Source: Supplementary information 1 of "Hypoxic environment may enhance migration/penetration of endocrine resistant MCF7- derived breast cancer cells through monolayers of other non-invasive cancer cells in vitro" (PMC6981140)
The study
The authors grow human breast cell lines in culture, including lines derived from MCF7 breast cancer cells, and test how they move, alone or next to each other, with or without chemicals that mimic low oxygen.

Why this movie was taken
It follows two MCF7-derived lines placed side by side under normal conditions, with no hypoxia-mimicking drug. On the left are EII cells (oestrogen receptor positive, control plasmid, expressing GFP); on the right are pII cells (oestrogen receptor silenced by shRNA, labelled beforehand with Qtracker red dye). They were seeded in adjacent compartments of an Ibidi chamber; the spacer was then removed, leaving an empty gap in the middle. The frames seen look like phase contrast, with no obvious green or red signal. Single field, 10x objective, 37 °C; the methods state one image every 10 min. No clock or scale bar is visible in the frames seen.

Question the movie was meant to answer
How does each of the two cell populations behave over time when they face each other across an empty gap?

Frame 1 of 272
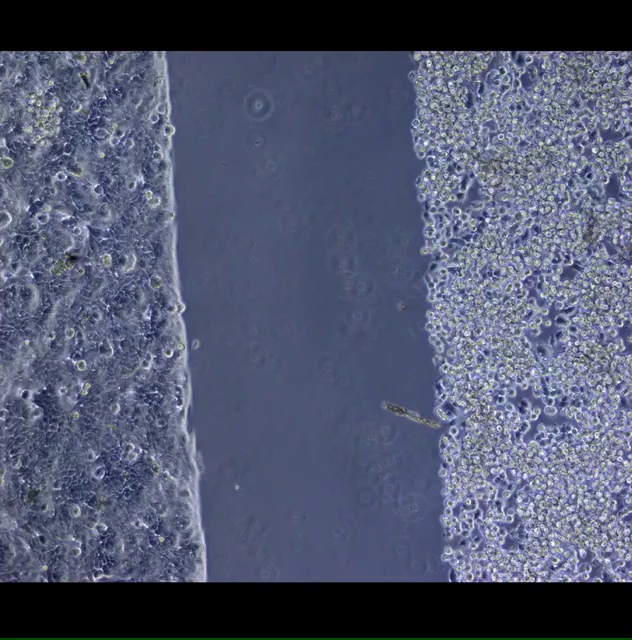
Two breast cancer lines with a common MCF7 origin face each other across bare substrate, and neither has yet entered it. The EII cells keep oestrogen receptor and the epithelial habit that goes with it: in MCF7-type cells, E-cadherin junctions tie neighbours together, so a sheet normally advances as a unit, its edge cells extending lamellipodia while the followers stay coupled. In the pII cells, shRNA has silenced the receptor; in other work on this line, E-cadherin falls, vimentin rises, and the cells become spindle-shaped or sometimes round, form only loose colonies and close scratches faster than MCF7 [PMC3119661]. Because the spacer was lifted rather than the layer scratched, the edge cells gain free space with little injury, and the experiment asks how each population uses it and whether each responds to the other.

At this starting point, the EII cells form a confluent, flattened sheet with a smooth, continuous margin still moulded by the spacer wall. The pII cells are crowded but mostly round and phase-bright, with individual outlines; some of the darker patches among them hold flat, spread cells. The rounding could reflect crowding, recent seeding or weak adhesion. It could also be a handling effect: pII cells, but not EII cells, ball up reversibly when medium turns alkaline outside the CO2 incubator and respread within two to three hours of its return [PMC3788134]. Whether they flatten later should help decide. With no fluorescence visible, identity rests on which side each line was seeded.

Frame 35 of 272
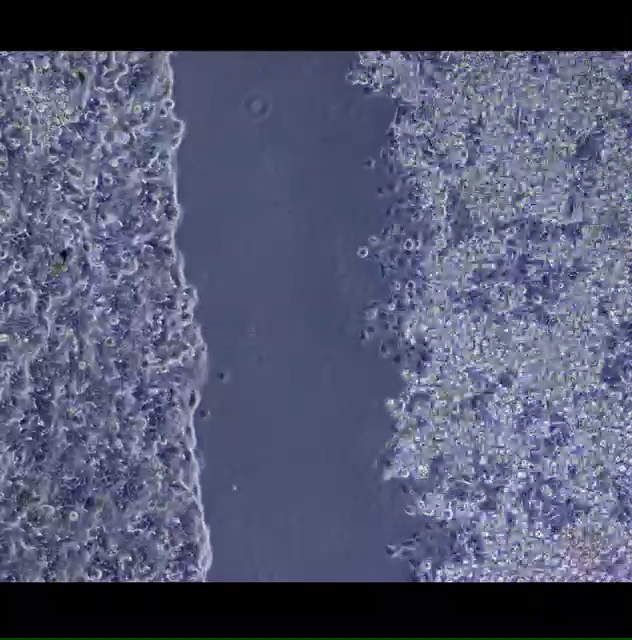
The pII cells are invading the gap well ahead of the EII cells, and the two lines move differently. Over nominally 5.7 h, the pII margin advances steadily across about 14% of the original gap, then breaks into uneven tongues with single cells scattered ahead of it. Neighbours therefore hold one another back only weakly, as expected after loss of oestrogen receptor. Deeper in, patches of flat, elongated cells shift among the rounded ones, so the followers rearrange too. Many pII cells remain rounded long after a handling effect on shape should have faded, while those at the front are already spindle-shaped; crowding is therefore a likelier cause than incomplete attachment, although compression blurs the interior.

The EII sheet covers only about 4% of the gap and stays continuous. Its straight edge becomes scalloped mainly late in the interval, probably as groups of edge cells extend lamellipodia while junctions keep them tied to followers. The few isolated bodies ahead of it look like loose cells.

The fronts have not met, so contact cannot explain the difference; division is probably too slow to do so, but spreading from crowding may contribute to the pII advance.

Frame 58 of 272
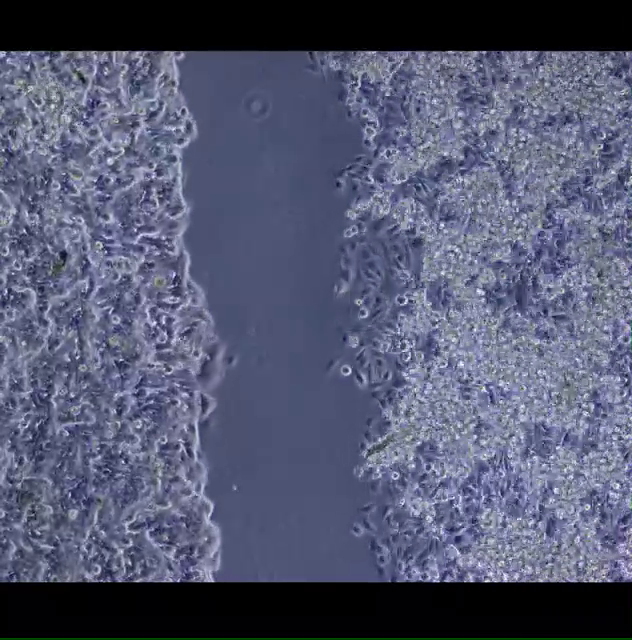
The pII cells keep invading, and those with room now spread out. Over nominally another 3.8 h, spindle-shaped, flattened cells fill the band behind the leading edge, while the crowded mass behind stays round and phase-bright. Free space therefore probably lets them build adhesions and polarise, so crowding explains much of the rounding, and poor attachment as a fixed trait looks less likely. Deeper patches of flattened cells, some elongated, shift as the bright cells around them, perhaps piled on top, rearrange. Several cells at the front turn bright and round: one spindle lying ahead of it balls up and is still round some 40 minutes later, so it may be entering mitosis, while others could be briefly detaching. No daughter pair is resolved yet.

The EII sheet advances several-fold less and remains unbroken. Its edge bulges further, most clearly mid-margin, where a thin, veil-like protrusion, probably lamellipodial, spreads onto bare substrate with the sheet following. The gap narrows mainly from the pII side. Neither front visibly turns or stalls, so nothing yet suggests sensing across it.

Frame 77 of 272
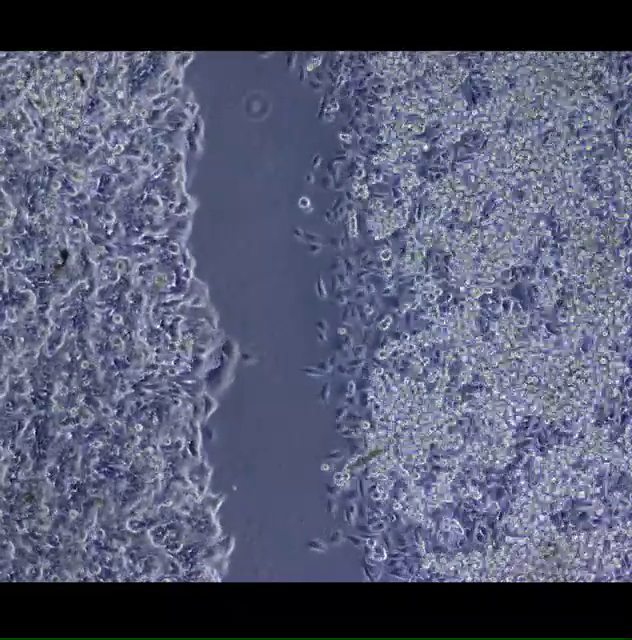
The pII front is changing from a crowded margin into a loose fringe of single migrating cells. Over nominally 3.2 h, flattened spindles separate from their neighbours with bare substrate between them, so their advance does not depend on continuous junctions, fitting a mesenchymal mode. Their long axes vary, some pointing across the gap and others lying along the front, so net invasion probably reflects motile cells spilling into free space rather than strict guidance. The rounded mass behind also moves forward, suggesting crowded cells keep supplying the front. The spindle that had balled up ahead of the front stays round for about an hour and a half in all, then becomes two adjoining bodies, which is best read as a division. Another phase-bright round cell persists ahead of the front for over an hour without splitting; mitosis or weak attachment would both fit.

The EII sheet still gains less ground and stays joined, though pointed edge cells now stand out. At the mid-margin bulge, a broad flat cell or small group leads, and the small body ahead moves with it. That body may therefore be an attached cell or protrusion tip, rather than the loose cell I suggested. The fronts remain apart, with no clear cross-gap response.

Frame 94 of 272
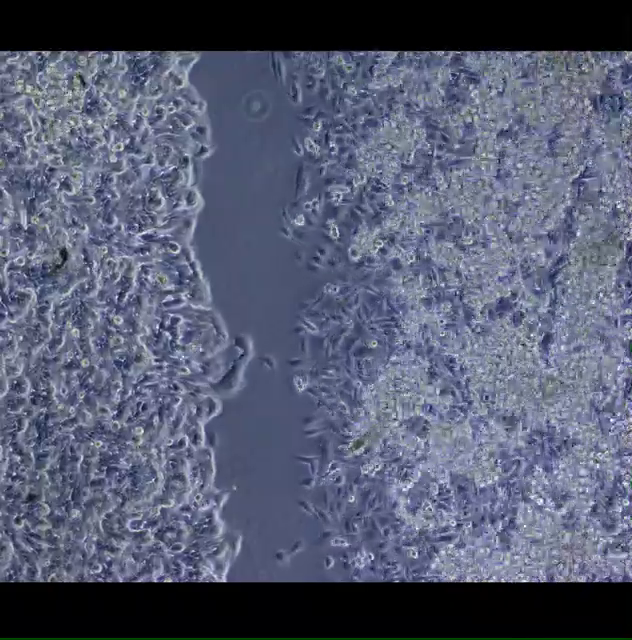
The pII cells keep feeding the gap from behind and also divide within it. Over nominally 2.8 h, the loose fringe fills with spindle-shaped cells, and a broad fan of them now occupies mid-front ground that was sparsely covered before. Leaders therefore do not simply disperse; followers catch up. Two fringe cells ball up and, about half an hour later, become two equal, adjoining cells, the expected course of mitosis, so new cells add a little to the supply. Two other cells still move ahead without visible contact with the rest, again showing that cohesion is optional. The phase-bright round cell ahead of the front barely moves and stays round for over two hours until the front reaches it, which favours weak attachment over normal mitosis. Deeper in, round cells lie among or over elongated ones; compression blur prevents judging whether their number is falling.

The EII sheet gains less ground and stays joined, its mid-margin bulge still led by a broad, flat cell or small group. The small body ahead advances with clear substrate behind it, so it is probably a migrating cell rather than a protrusion tip, its identity unconfirmed without fluorescence. It now nears the pII front, but neither side visibly slows or turns.

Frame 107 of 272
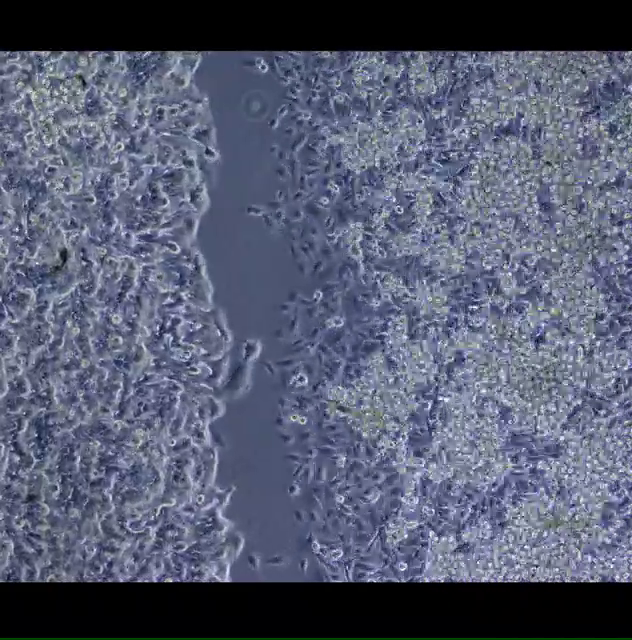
Individual pII cells are now crossing most of the gap on their own. Over nominally 2.2 h, a pair near one end of the front travels steadily toward the EII margin, while others detach elsewhere and behind them the fringe fills in. The pair does not obviously slow or turn as it nears the EII sheet, so any mutual sensing probably acts at close range, if at all. The crowded pII patch nearest the front also shifts forward, carrying a dark clump with it, which suggests bulk movement of the mass as well as cells peeling off its edge. Clearer detail confirms that much of this mass is still round.

A new pair of bright, round, similar cells at the pII front could be freshly divided daughters; two weakly attached neighbours would look similar.

The EII edge creeps forward as one sheet. Its broad leader extends slightly but stays attached at its base. The small body ahead of it has almost stopped, and pII cells have now reached it; contact may be why, but its identity remains unknown.

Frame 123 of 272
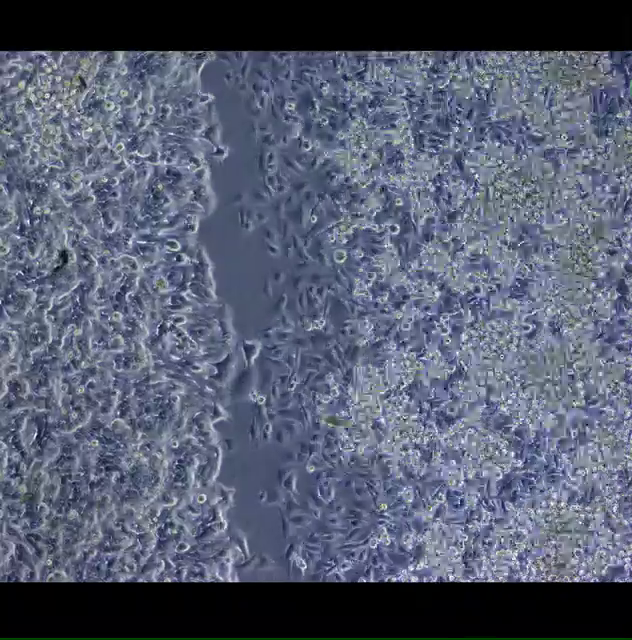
The pII cells have nearly bridged the gap at the middle, where their fringe now lies against the broad EII leader, which has not advanced over nominally 2.7 h. The rest of the EII margin, still facing open substrate, keeps creeping at its earlier slow pace, so contact may be holding that leader locally, though a pause of its own would look the same. At one end, the travelling pII pair reaches the EII edge: the first cell stops there and lies against the margin as a spindle, and the second closes up behind it. Neither visibly enters the sheet, pushes it back or breaks it.

The band of flattened pII cells widens while the crowded patches behind look more broken up, and the nearest one still edges forward with its dark clump. Cells leaving the pile and spreading therefore probably supply the front together with slow movement of the pile itself, though compression exaggerates the change.

The bright pair I suggested might be new daughters stays round while travelling toward the leader. Weakly attached cells, perhaps carried by spread neighbours, now fit better.

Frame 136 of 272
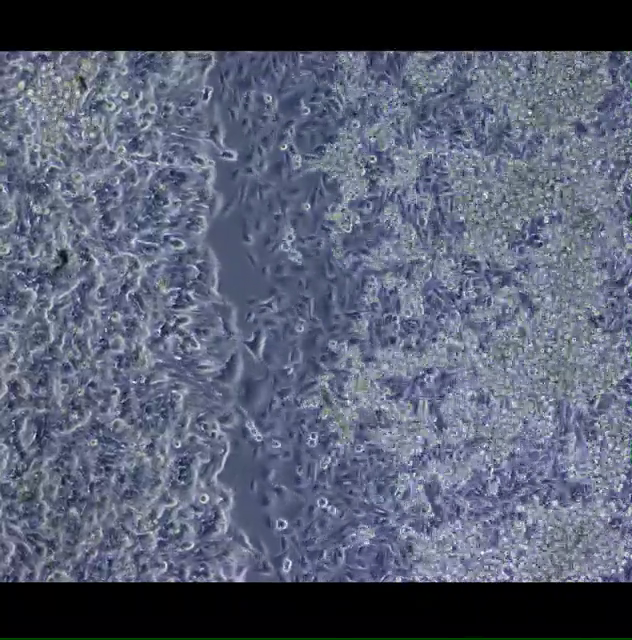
The pII cells are closing the gap almost by themselves. Over nominally 2.2 h, their fringe fills most of the free space at one end and comes up to the EII margin, leaving mainly two open pockets either side of the mid-margin bridge. Individual spindles reach the border at different times, as expected when each cell largely steers itself. Behind them, tracts of elongated cells widen between the bright patches, supporting supply by cells leaving the pile, although one patch also edges forward.

Division adds to the fringe. One cell balls up near the leader, splits within about 40 minutes into two equal round cells, and these begin to respread about an hour later. A second, larger cell stays a smooth sphere for about 40 minutes, then is replaced by two or three small round cells that drift apart in a chain; division fits, possibly an uneven one, though a neighbour may have joined them. In other work, pII cells round up before dividing and then separate, whereas MCF7 daughters stay together [PMC3119661].

The EII sheet keeps creeping at its earlier pace and is not visibly displaced. Its broad leader seems to flatten further among the pII cells, which weakens my suggestion that contact was holding it. The bright pair moves along the border rather than into the sheet, so the intact EII margin may resist entry.

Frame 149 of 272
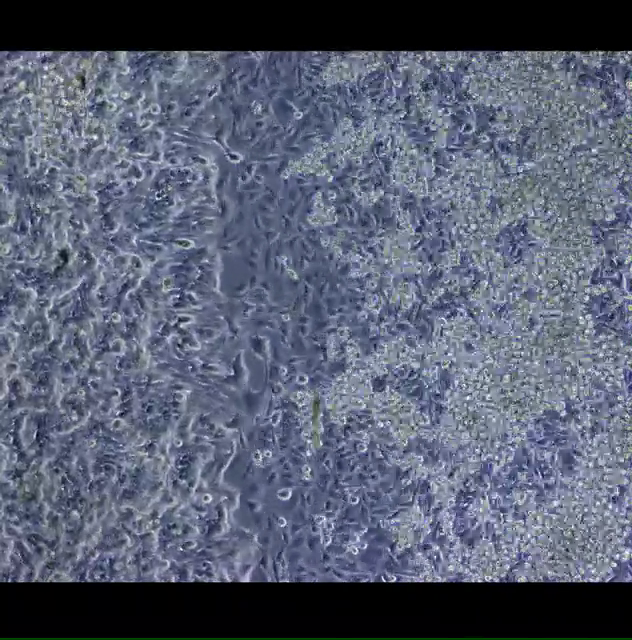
The pII cells have nearly finished closing the gap. Over nominally 2.2 h, single spindles spill into both open pockets, leaving small bare areas against the EII margin. With little free substrate left, their movement should now become limited by neighbours and by the EII border.

The crowded pII patches also keep moving forward: round cells push out as lobes over or among the flattened band, and the dark clump travels with them. Bulk movement therefore contributes alongside cells leaving the pile.

The EII sheet is as slow where substrate is still bare as where pII cells have arrived, and its pace has not changed, so contact neither explains its slowness nor slows it yet. Its cells just behind the margin now stretch out toward the pII side, as expected if the edge pulls on followers that lag behind. Where elongated cells bridge to it just beside the broad leader, its bright edge fades, probably because a free edge has become a cell-cell border; without fluorescence, mixing cannot be excluded. The leader stays very flat and in place among pII cells. The bright pair remains round and slides farther along the border, again not entering the sheet.

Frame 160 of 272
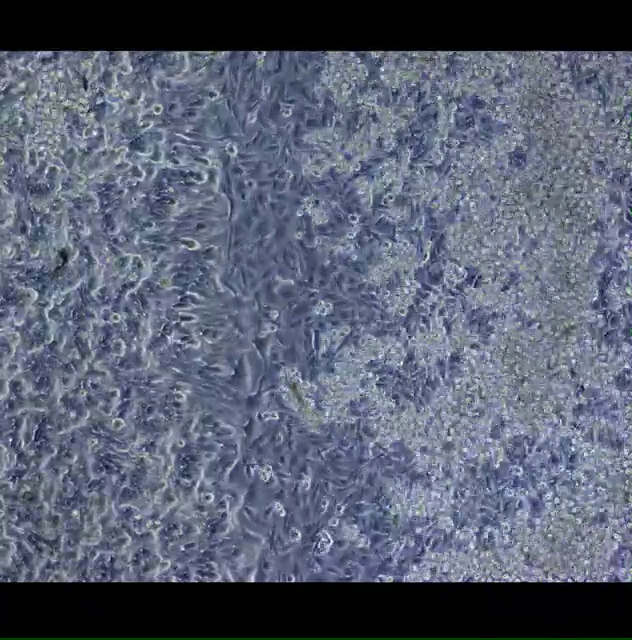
The pII cells have all but closed the gap. Over nominally 1.8 h, flattened cells fill the larger pocket and leave only slivers of bare substrate beside the EII margin. The pII cells now reach this margin along most of its length, yet the EII sheet keeps advancing at its earlier slow pace, so contact has not stopped it; part of its edge remains a sharp line against the pII spindles. Intact EII junctions probably help keep the populations apart and let the sheet move as a unit, and its cells behind the margin are now clearly drawn out toward the pII side. Beside the broad leader the border is indistinct, so local mixing remains possible. The leader persists, hemmed in by pII cells.

With free substrate gone, spreading must slow, but the crowded pII mass still pushes forward. The lobe nearest the leader advances and its dark clump moves and turns with it, so these round cells are probably carried or crawling over the flattened layer. Within the band, two cells that had balled up, one of them a flat cell seen rounding just before, each give way to two or more small round cells, so division continues there. Other round cells, including the bright pair, gather in small clusters that persist, which weakly attached cells sticking together would explain.

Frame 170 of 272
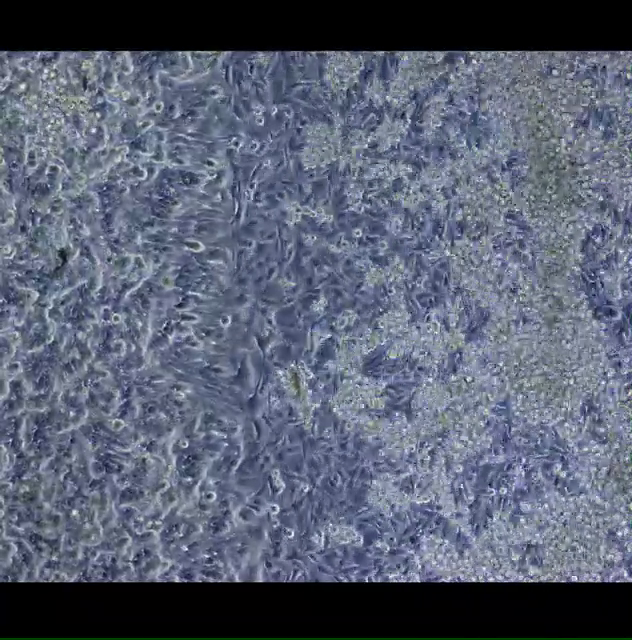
With almost no free substrate left, the pII cells are now repacking rather than invading. Over nominally 1.7 h, the last slivers beside the EII margin fill, and where that margin had been a sharp bright line, slender cells now lie along it. Spindles that cannot go forward probably turn and align with the border, though EII edge cells changing shape could look similar.

Behind them, the crowded pII lobe nearest the leader stops advancing and loosens, while its dark clump turns almost in place. Flattened, elongated cells become visible over wider tracts deeper in the mass. Round cells are probably dispersing or settling into the layer beneath, but compression blur prevents tracking individuals.

The EII sheet does not stop with them. It creeps on at the pace it had before contact, unbroken, so it must be taking up leftover space or pressing against the pII cells, whose own approach to the border has fallen almost to nothing. Its leader remains hemmed in and looks narrower. Just inside the EII border near it, a cell balls up within about half an hour; it could be entering mitosis or detaching, and no daughters are visible yet.

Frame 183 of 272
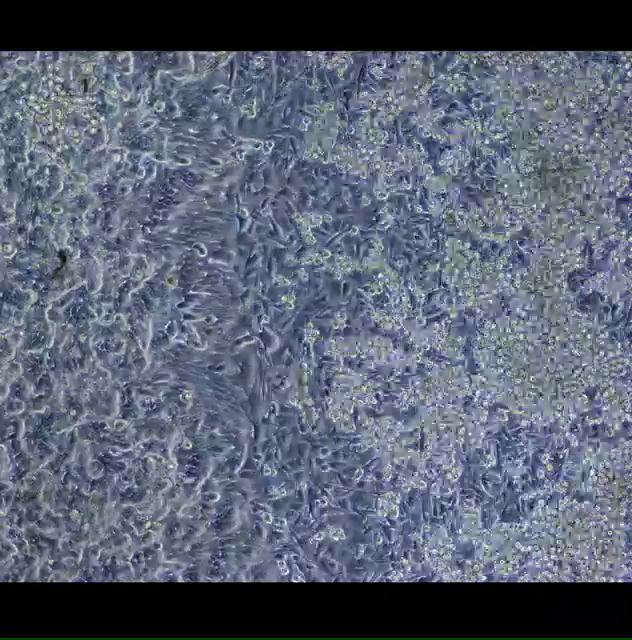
The pII cells keep reshuffling within a filled space, with no net front advance. Over nominally 2.2 h, round cells close over patches of flattened cells deeper in the mass while other patches open nearby, so the pile is shifting rather than simply settling into the layer below, as I suggested. A sharper view shows single round cells dotted over or among spindles, which supports a mobile, loosely adherent population above a spread one; the apparent abrupt change in number owes much to compression. The lobe nearest the leader stays put, its dark clump only turning slightly.

The EII sheet still advances, more slowly now that pII cells fill the space ahead, and stays intact, with stretched edge cells pointing toward the border. Its round cell near the leader splits into two within about half an hour of rounding fully, and the daughters flatten back into the sheet soon after, so EII cells can divide without leaving their neighbours. A second cell beside the leader then rounds and draws out into a bright, two-lobed bar, possibly another division. The leader persists as a narrow strip. The pII spindles against the margin now lie at mixed angles, so the alignment I described was local or temporary. A small cluster of round cells gathers at the border elsewhere without visibly entering the sheet.

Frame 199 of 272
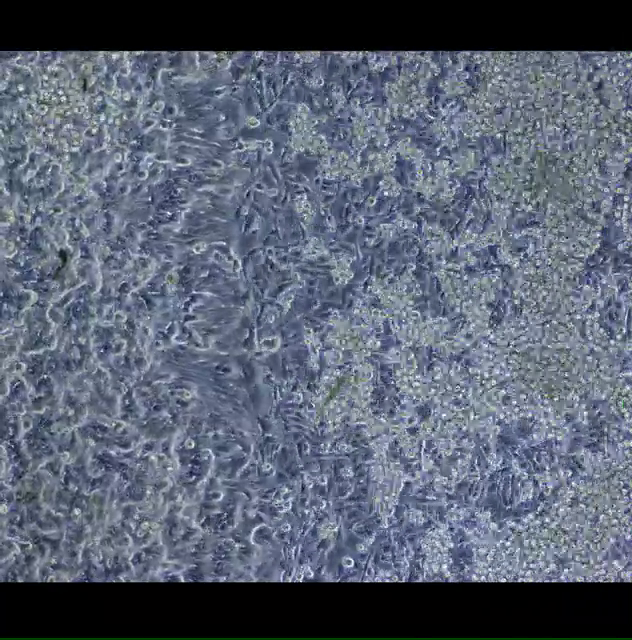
The crowded pII cells keep rearranging, and the part of the pile nearest the leader now reverses. Over nominally 2.7 h, the dark clump in that lobe first drifts slightly along the border, then turns and moves back into the pII mass by roughly an eighth of the original gap width, with round cells still packed around it. The EII sheet advances only about a tenth as far in the same time, so it cannot simply have pushed the lobe back; cells pulling on one another, or on the spread cells beneath, could do so, as could gentle drift of the medium. My earlier reading of its advance as bulk pushing by the mass is therefore weakened. Behind the lobe a patch of flattened cells opens and persists, while a deeper one shifts and shrinks. The spread pII cells nearest the border no longer gain ground.

The EII sheet remains intact and keeps creeping along its whole length, though at about half its earlier pace, and its boundary against the pII spindles looks sharper again near mid-margin. Its cells can thus still edge forward long after contact. The leader stays in place.

A large round cell among the pII cells persists for over an hour, so mitosis or weak attachment remains possible; no daughters are visible.

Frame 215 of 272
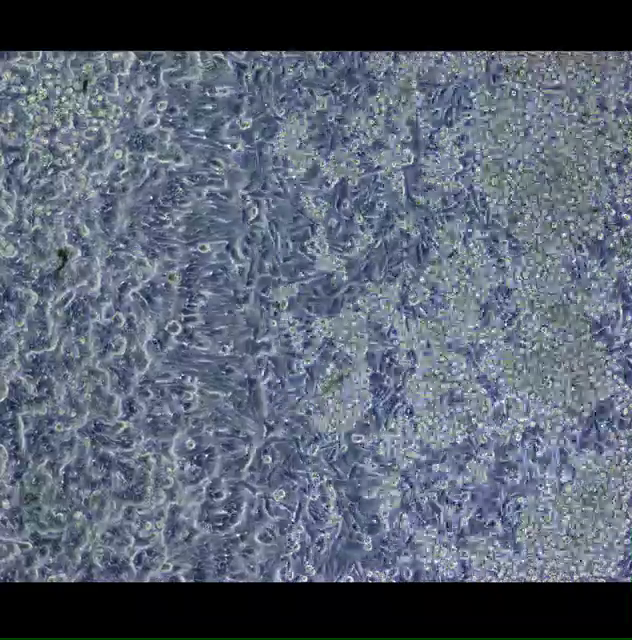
The pII cells remain mobile after closure, but their movement now redistributes cells rather than gaining ground. Over nominally 2.7 h, deeper islands of round cells shift and shrink while flattened cells occupy wider tracts between the larger piles. The lobe nearest the leader keeps its round cells, and its dark clump turns with little travel, so the earlier retreat does not become sustained. Round cells probably crawl over the spread layer or stick together, while some may flatten into it; compression blur prevents choosing between these.

The EII sheet goes on creeping at about half its pre-closure pace, and its leader remains a narrow strip. Elongated cells behind its edge still point toward the pII spindles without a visible breach, as expected if intact junctions and crowding limit mixing, though lone invaders would be missed without fluorescence.

Within the EII sheet, a large, irregular-rimmed round cell stays in one place for about two hours and is sharply outlined by the end; with no daughters in that time, damage or loosening from the substrate fits better than normal mitosis. Among the pII cells near one end of the border, another stays round for about two hours, favouring weak attachment or damage over normal mitosis.

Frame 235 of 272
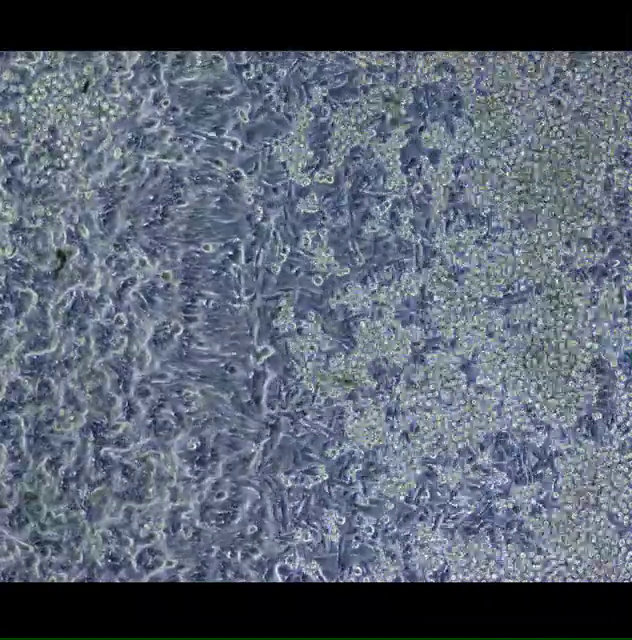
The pII cells keep reorganising behind the closed gap, and their round cells are gathering into clumps rather than pressing on the EII side. Over nominally 3.3 h, the broad islands nearest the border break into smaller, compact clusters with flattened spindles exposed between them. The lobe nearest the leader draws back slightly, and round cells progressively cover most of the flattened tract that had separated it from the pile behind. Its dark clump shifts a little the same way. Round cells probably adhere to one another while crawling or being carried over the spread layer, so a flattened patch can be covered again and need not mark lasting settlement.

The EII sheet stays intact and creeps on at about half its pre-closure pace, and the spread pII cells just beyond the border now drift slightly back with it, so the sheet is probably displacing its neighbours by a small amount. A bright, angular border cell persists beside the leader for about two hours; its identity is unclear. The large round cell inside the sheet keeps its shape and place for the whole interval without producing daughters, which makes normal mitosis unlikely.

